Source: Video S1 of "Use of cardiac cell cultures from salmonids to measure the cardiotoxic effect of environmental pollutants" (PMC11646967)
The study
The authors make primary cultures from the hearts of salmonid fish (Atlantic salmon, brown trout, rainbow trout), expose them or whole yolk-sac larvae to micro- and nanoplastic particles or crude oil, and count contractions over 7 days.

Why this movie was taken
It is part of the basic description of the cultures, before the exposure results. It shows a rainbow trout cardiac cell culture; cells were isolated by collagenase digestion of pooled yolk-sac larval hearts, plated on fibrin gel and kept at 15°C for about 3-4 weeks before use. No pollutant treatment is mentioned for this clip. It is a single-panel transmitted-light view (phase-contrast in appearance; mode not stated) with no fluorescent marker. The paper calls clumps in this field dead cell aggregates and uses them as position landmarks. Frame interval, duration and scale are not given; no clock or scale bar is visible in the frames supplied.

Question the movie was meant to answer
Does anything in the culture move over time and, if so, where, in what direction, and does it repeat?

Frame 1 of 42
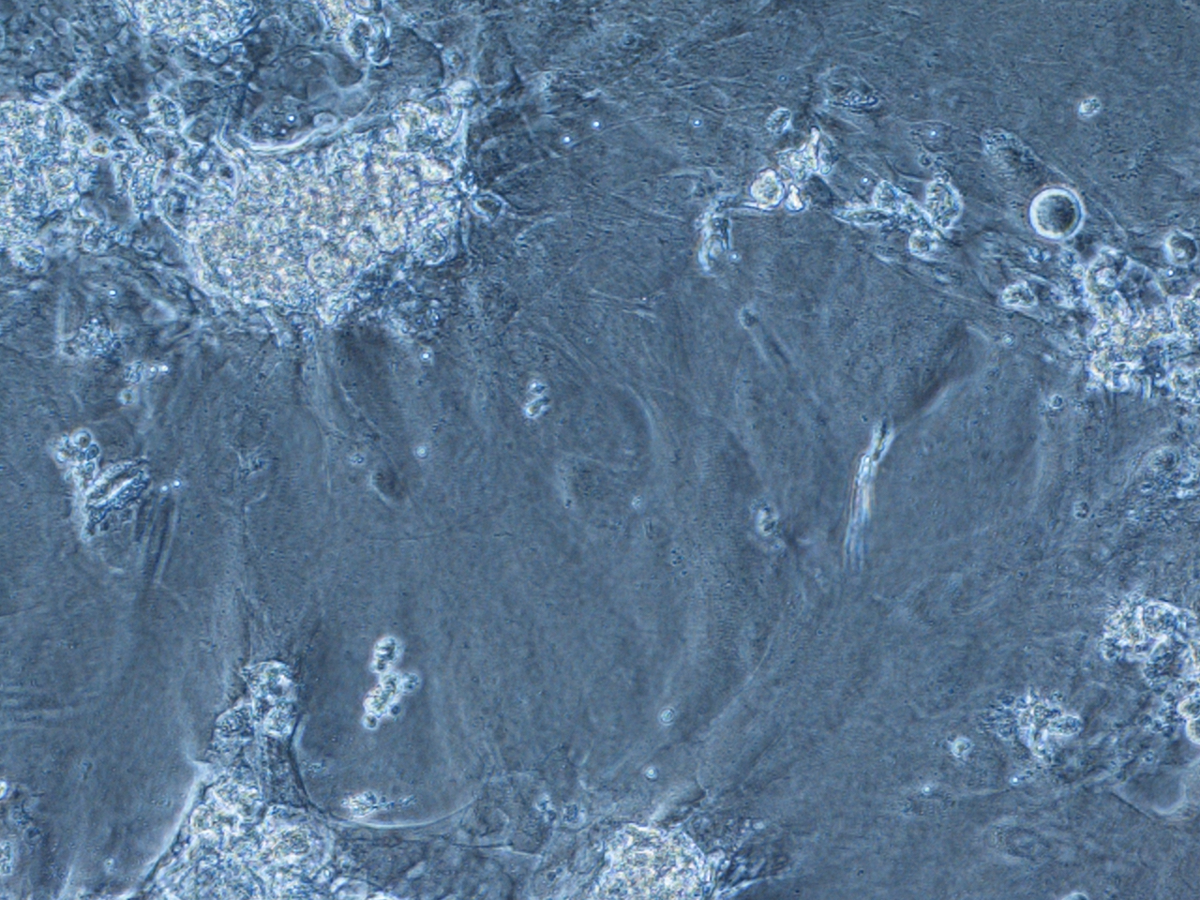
This is a mixed primary heart culture from rainbow trout larvae, probably containing cardiomyocytes along with fibroblast-like and endothelial cells, though nothing here labels cell type. In fish hearts generally, pacemaker cells depolarise spontaneously, current spreads through gap junctions, and calcium entering across the membrane drives actin-myosin shortening; relaxation follows as calcium is pumped and exchanged out. Cultured cells that keep this machinery can beat without nerves, tugging on their neighbours and on the soft fibrin beneath. The movie asks whether any of this culture moves, and whether that movement has a fixed direction and returns to its start, as beating would, or drifts one way, as crawling or a slipping gel would.

At this moment the cells form a thin, spread layer between dense, granular clumps, which the paper identifies as dead cell aggregates. Fine strands and folds fan out from the large clump and run across the layer between clumps, suggesting aligned cells or matrix under tension. Such lines could carry a pull from living cells to the clumps, making even dead material a passive marker of force. Scattered rounded cells and debris sit on or in the layer. A single frame cannot show which cells are contracting, or whether any are.

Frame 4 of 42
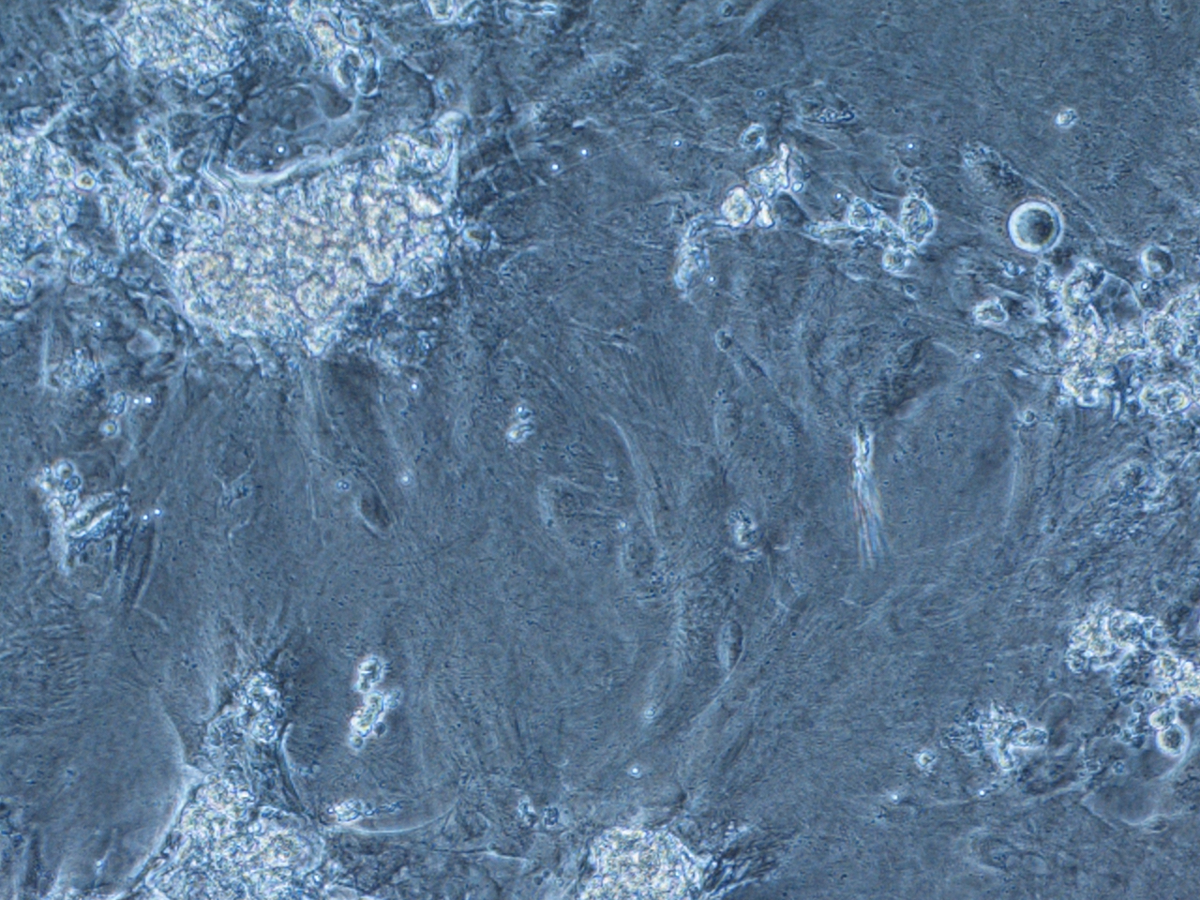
The cell layer has shortened, most likely because cardiomyocytes within it contracted and pulled the connected sheet and soft fibrin with them. The large dead aggregate moves toward the lower clumps, while the neighbouring lower central clump hardly follows. The gap between them narrows by roughly 5%, and small cells lying on the layer below the large clump are carried the same way. The aggregates on the opposite side shift sideways toward the middle of the sheet, some of them farther than the large clump does. The bright spindle-shaped structure also swings to a new tilt, so the layer is deforming unevenly.

A stage shift could account for the shared part of this motion, but not for these local differences. Oval cell outlines look sharper in the centre, perhaps because the sheet thickened or changed height, though refocusing would look the same. The dead clumps therefore work as passive force markers, as suggested earlier. Only a return to the starting positions would distinguish a beat from sustained tension or gel slippage.

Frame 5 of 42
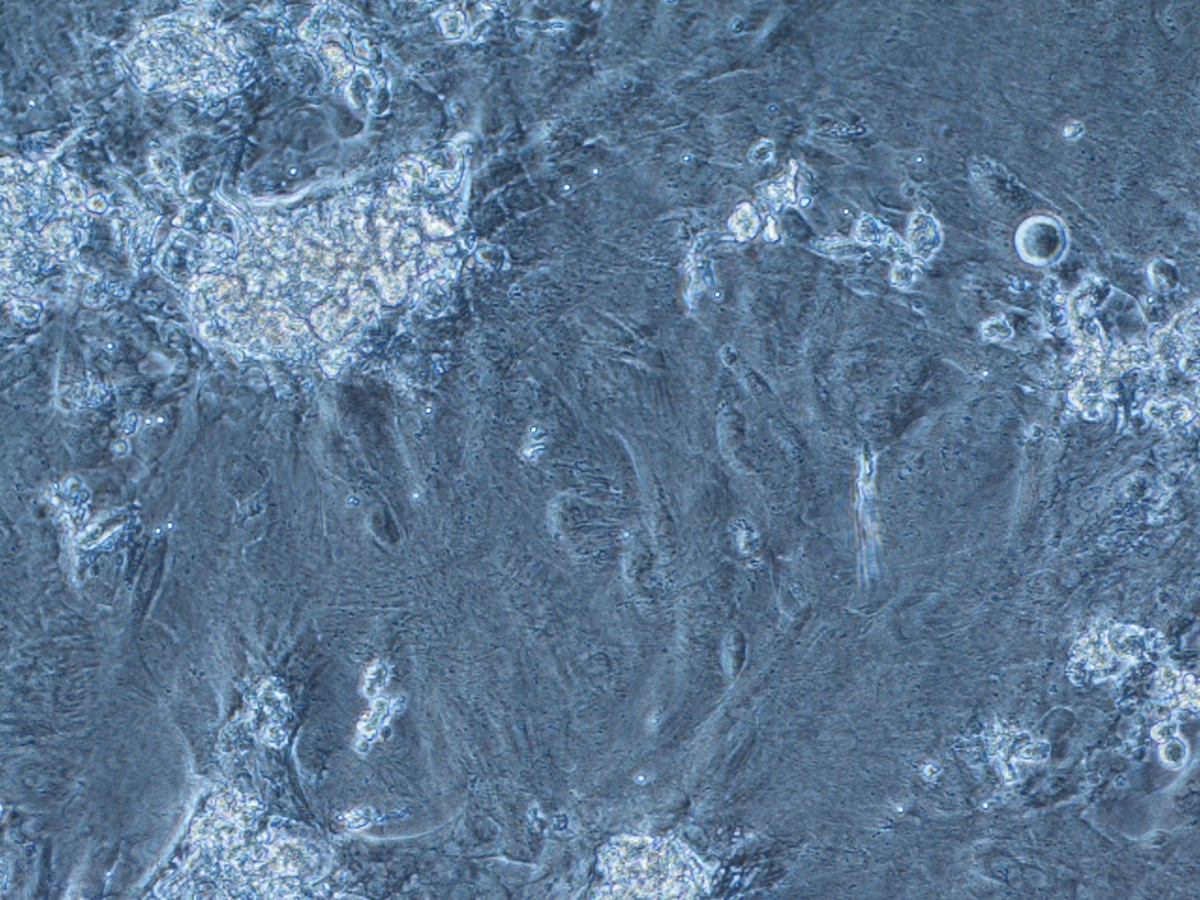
The culture is still shortening along the line from the large dead aggregate to the lower clumps. The aggregate travels farther that way, at least three times as far as the lower central clump, so the layer between them narrows by another 2-3% in one frame interval. Small cells just below the large aggregate move about three-quarters as far as it does, while those closer to the lower clumps move progressively less, as expected of a connected sheet being compressed rather than cells crawling independently.

Not every part is in step. The spindle-shaped structure swings slightly back toward its starting tilt, and most of the field loses part of its earlier sideways shift toward the large aggregate's side, while the main gap is still closing. Probably one group of cells, perhaps partly outside the view, has begun to let go while cardiomyocytes nearer the aggregate still cycle cross-bridges with cytosolic calcium high, although no calcium was measured. A stage shift could mimic the shared part of this motion, but not the gradient or the spindle's rotation. Cell borders in the large aggregate sharpen, probably because it changes height relative to focus. Without a return, a beat remains unproven.

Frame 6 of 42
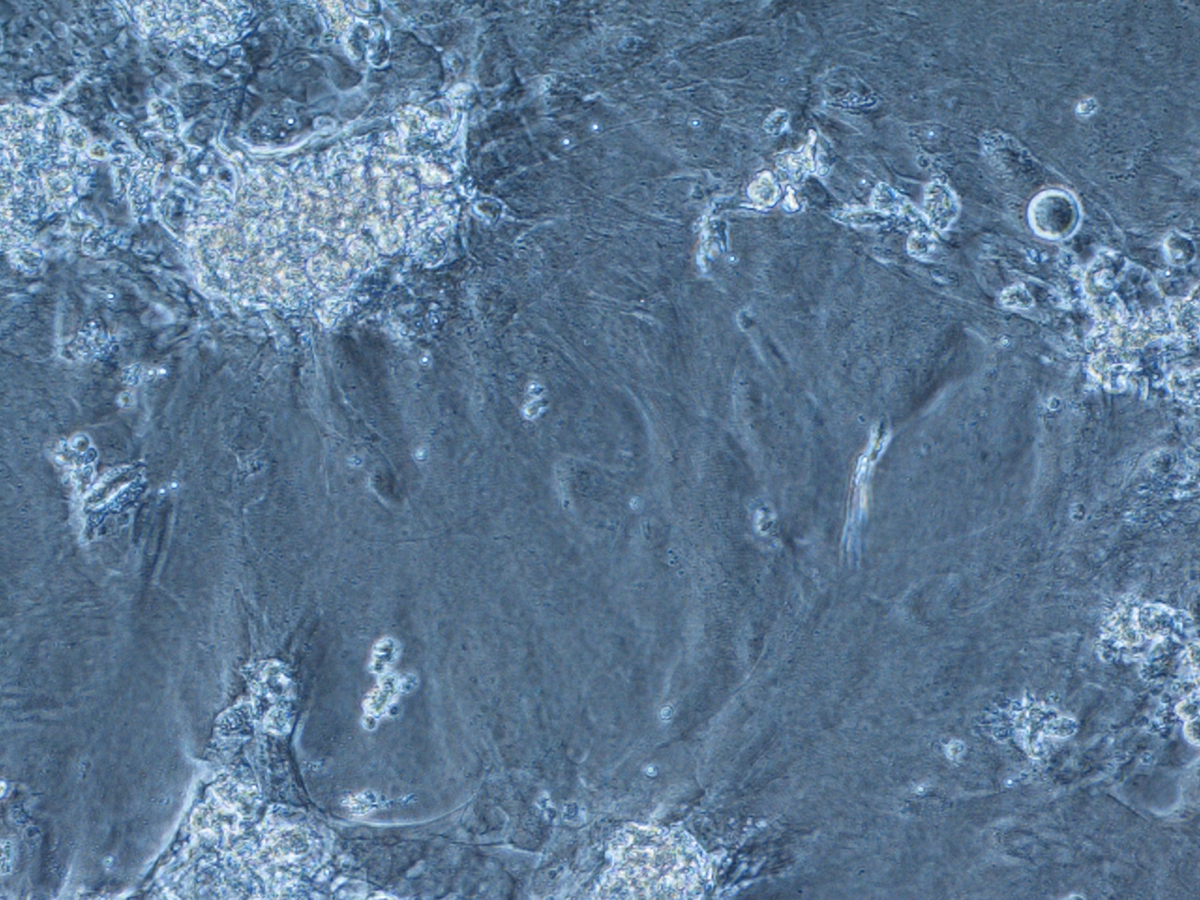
The sheet has reversed and is lengthening, most likely because the cardiomyocytes relaxed and the stretched fibrin and matrix recoiled. The large dead aggregate springs back away from the lower clumps, roughly five times as far as the lower central clump moves the same way. The gap between them reopens by about 6%, undoing roughly nine-tenths of the narrowing within one frame interval. Small cells near the large aggregate move almost as far as it does and those near the lower clumps much less, so the same gradient runs backward. The opposite aggregates shift outward, and the spindle's two ends swing in opposite directions, restoring its original tilt.

In trout heart muscle, sodium-calcium exchange is thought to matter for calcium handling, and in vertebrate hearts pumps and exchangers clear calcium from the cytosol after each beat [PMC4269670]; that is probably happening here. The oval outlines in the centre fade again, linking their sharpening to the shortened state. One-way crawling or gel slippage now fits poorly. A pull from cells outside the view remains possible, and repetition is still unshown.

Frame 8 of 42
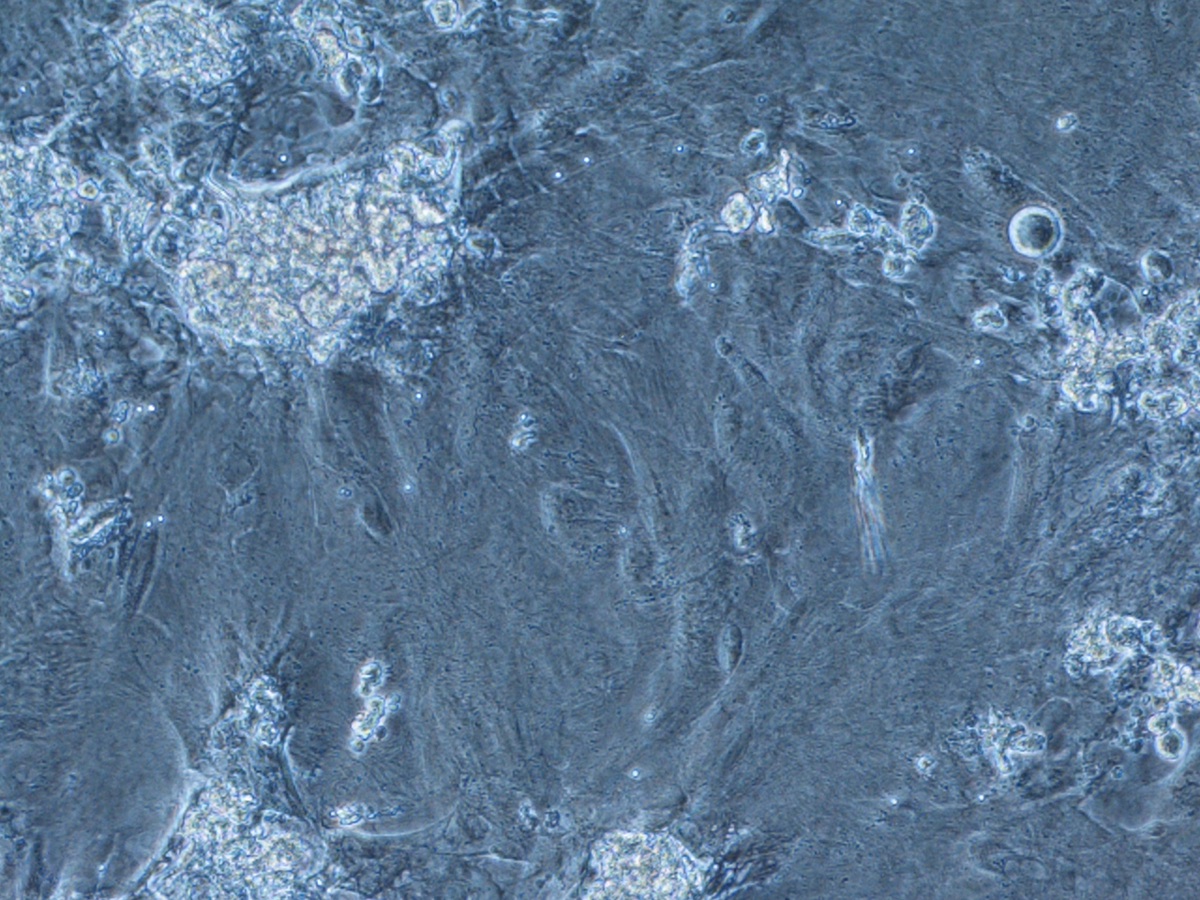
The sheet has shortened a second time, so it has now contracted, relaxed and contracted again, as spontaneously beating cardiomyocytes would make it do. It first finished relaxing, lying still at its starting layout in frame 7, and then shortened within a single frame interval. The large aggregate again heads for the lower clumps, about five to six times as far as the lower central clump moves that way. This narrows their gap by roughly 4-5% from rest, about three-quarters of the narrowest state caught in the first beat, although either true peak may fall between frames. Small cells between them follow in the same graded way, and the opposite aggregates move inward again.

The spindle's ends move in opposite directions, its lower end against the inward shift around it, so a local pull or twist probably acts there; a stage shift cannot explain that. Oval outlines in the centre and cell borders in the large aggregate sharpen again, tying this change to shortening, probably through height.

Pacemaker-like cells have probably fired again, with calcium re-entering coupled myocytes. Two shortenings show repetition but not yet a steady rhythm. The living layer between the clumps shortens most, so at least part of the pull probably arises within the view.

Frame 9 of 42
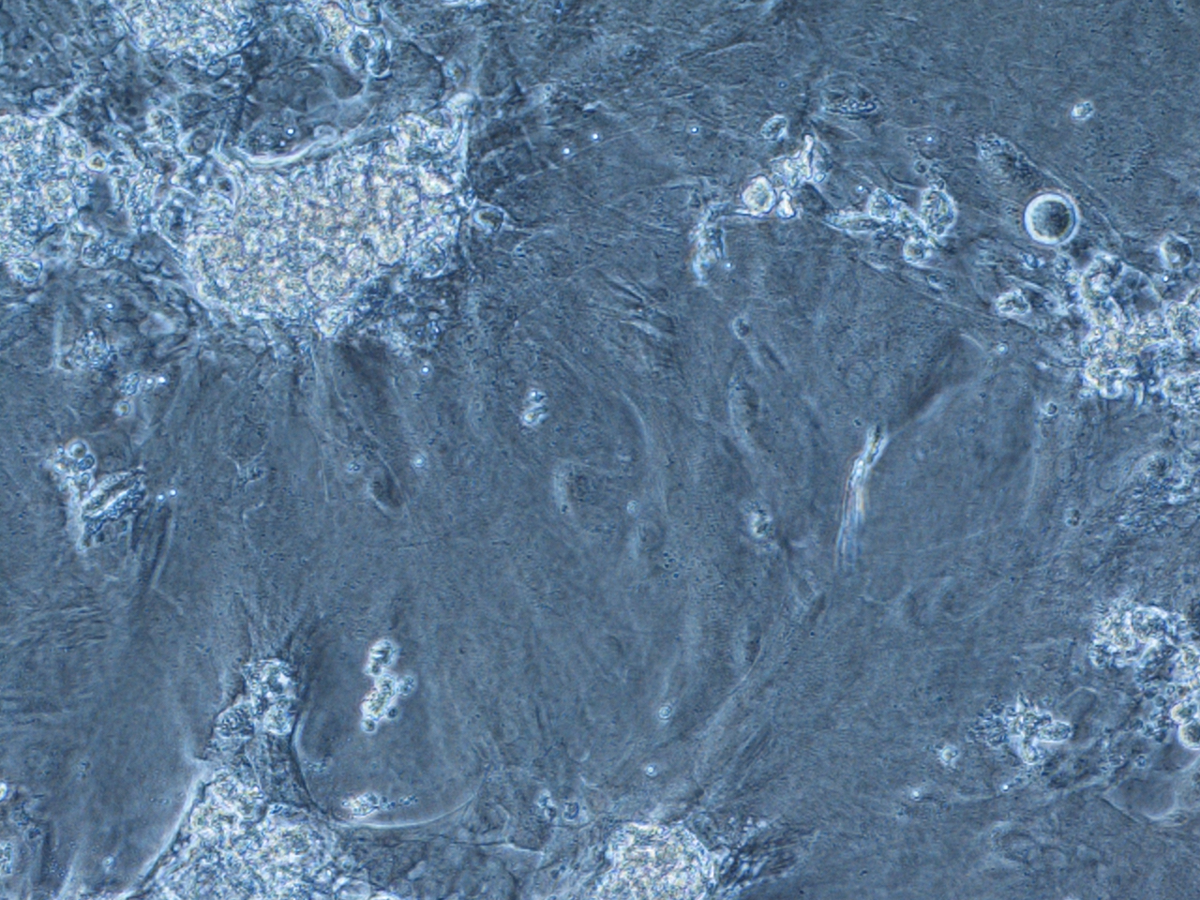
The sheet is relaxing from its second shortening, though not yet fully, and beating cardiomyocytes now explain the motion best. The large aggregate moves away from the lower central clump, which follows no more than about a third as far, and their gap reopens by 3-4%. About a third of the shortening remains. The opposite aggregates shift outward too, so the layer lengthens along both directions.

Most of the recovered length lies in the living layer between the clumps. Cells under the large aggregate recoil almost as far as it does, cells beside the lower clump on that side somewhat less, and those in the lower centre hardly at all along that direction. That places much of the shortening, and probably many of the contracting cells, in this layer, although passive compression cannot be excluded. The spindle's lower end swings against its surroundings, bringing it back to about its resting tilt before the rest of the sheet has recovered, probably because a local pull eased early.

Underneath, calcium is probably being cleared and cross-bridges are detaching, letting stretched matrix and fibrin recoil. With so few frames per cycle, rate and regularity remain uncertain.

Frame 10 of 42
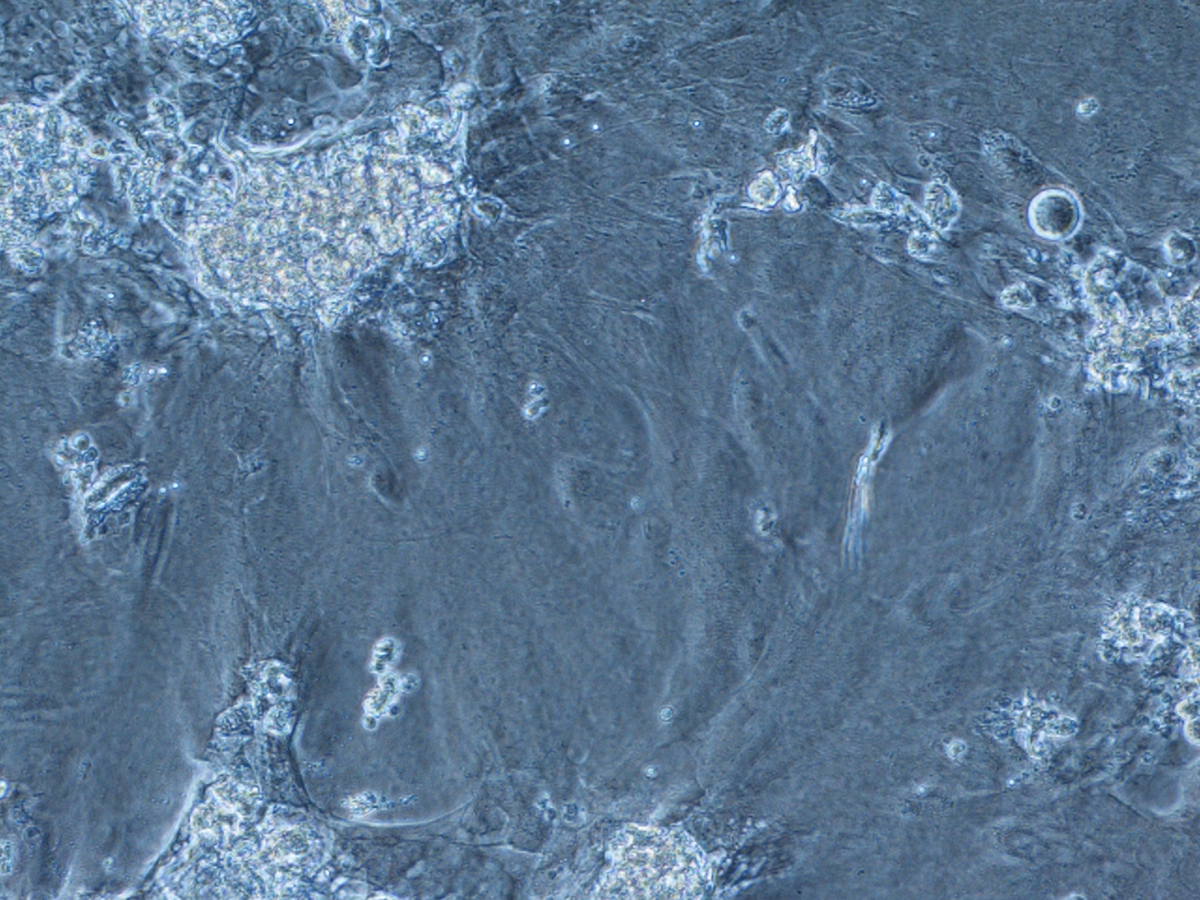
The sheet is finishing its second recovery. The large aggregate retreats a little farther while the lower central clump barely moves, opening their gap by only 1-2%, compared with 3-4% in the previous interval. Small cells just beneath the aggregate travel with it, those farther down the sheet less, and the opposite aggregates move outward again. Most of the recoil therefore came first, followed by a smaller remainder that leaves the sheet within about half a percent of its resting length.

Such a tail would fit the last attached cross-bridges releasing as the remaining cytosolic calcium is cleared, with viscous drag in the fibrin and matrix slowing the final recoil; motion alone cannot separate these. The central oval outlines fade again and cell borders in the large aggregate soften, as expected if the sheet is settling back to its relaxed height, although focus could contribute. No new shortening has started.

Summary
This trout heart culture behaves as a mechanically connected, spontaneously beating sheet. Cardiomyocytes most likely shorten together in the living layer between the clumps, pulling on neighbours, matrix and soft fibrin; the dead aggregates ride along as passive markers. Pacemaker firing, calcium entry and calcium removal are known from hearts generally but were not measured here.

The sheet lay still in frames 1 to 3, shortened by frame 4 and further by frame 5, and sprang back by frame 6, reaching its starting layout in frame 7. A second shortening appeared in frame 8, with about a third left in frame 9 and almost none in frame 10. The sheet then rested until about frame 17. The same pair of beats recurred from frames 18 and 22, and again from frames 32 and 36, with full rest after each pair. Cell outlines in the layer sharpened whenever it was short. No real times can be given, because the frame interval is unknown.

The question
Yes: most of the culture moves, and the movement repeats six times in 42 frames. The large aggregate and nearby cells move mainly toward the lower clumps, the opposite aggregates move inward, and displacement is smallest along the lower margin. The gap between large aggregate and lower central clump narrows by up to 6-7%. Parts of the living layer shorten by 8-10%, while several spans along the margins hold their length or stretch slightly. Everything returns to its start, which rules out crawling or gel slippage as the main cause. The return path differs, however: the sideways shift and spindle rotation ease before the main gap reopens. The beats come in couplets, their first visible movements alternating about 4 and 10 frames apart. The answer is clear for location, direction and repetition; rate in real time and the identity of the contracting cells remain unknown.

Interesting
1. The beats are paired, with one pair every 14 frames (frames 4 and 8, 18 and 22, 32 and 36). A second focus, a triggered extra beat or a block dropping regular beats could cause this; the pattern is clear within three pairs, the cause a guess. Longer, timed recordings with voltage or calcium imaging would separate these.

2. The pull is not synchronous across the sheet. The spindle-shaped structure swings by about 20 degrees early in shortening (frames 4 and 8) and back before full recovery (frame 9), and frames 22 and 23 have similar gaps but different sideways positions. Frame 18 shows a slight, nearly uniform shift before any narrowing, perhaps a pull from beyond the view, although a stage nudge could mimic it. My confidence in asynchrony is moderate. Fast calcium mapping, and staining the spindle for troponin, actin and collagen, would test it.

3. Oval outlines emerge in the central sheet at each shortening (frames 5 and 19) and fade on recovery (frames 6 and 20). Texture there rises much more than in the large aggregate, so a field-wide focus change is unlikely to be the whole cause; cell bodies or nuclei probably bulge as the sheet thickens. Fast z-stacks with membrane and nuclear dyes, repeated with blebbistatin to block contraction, would tell.

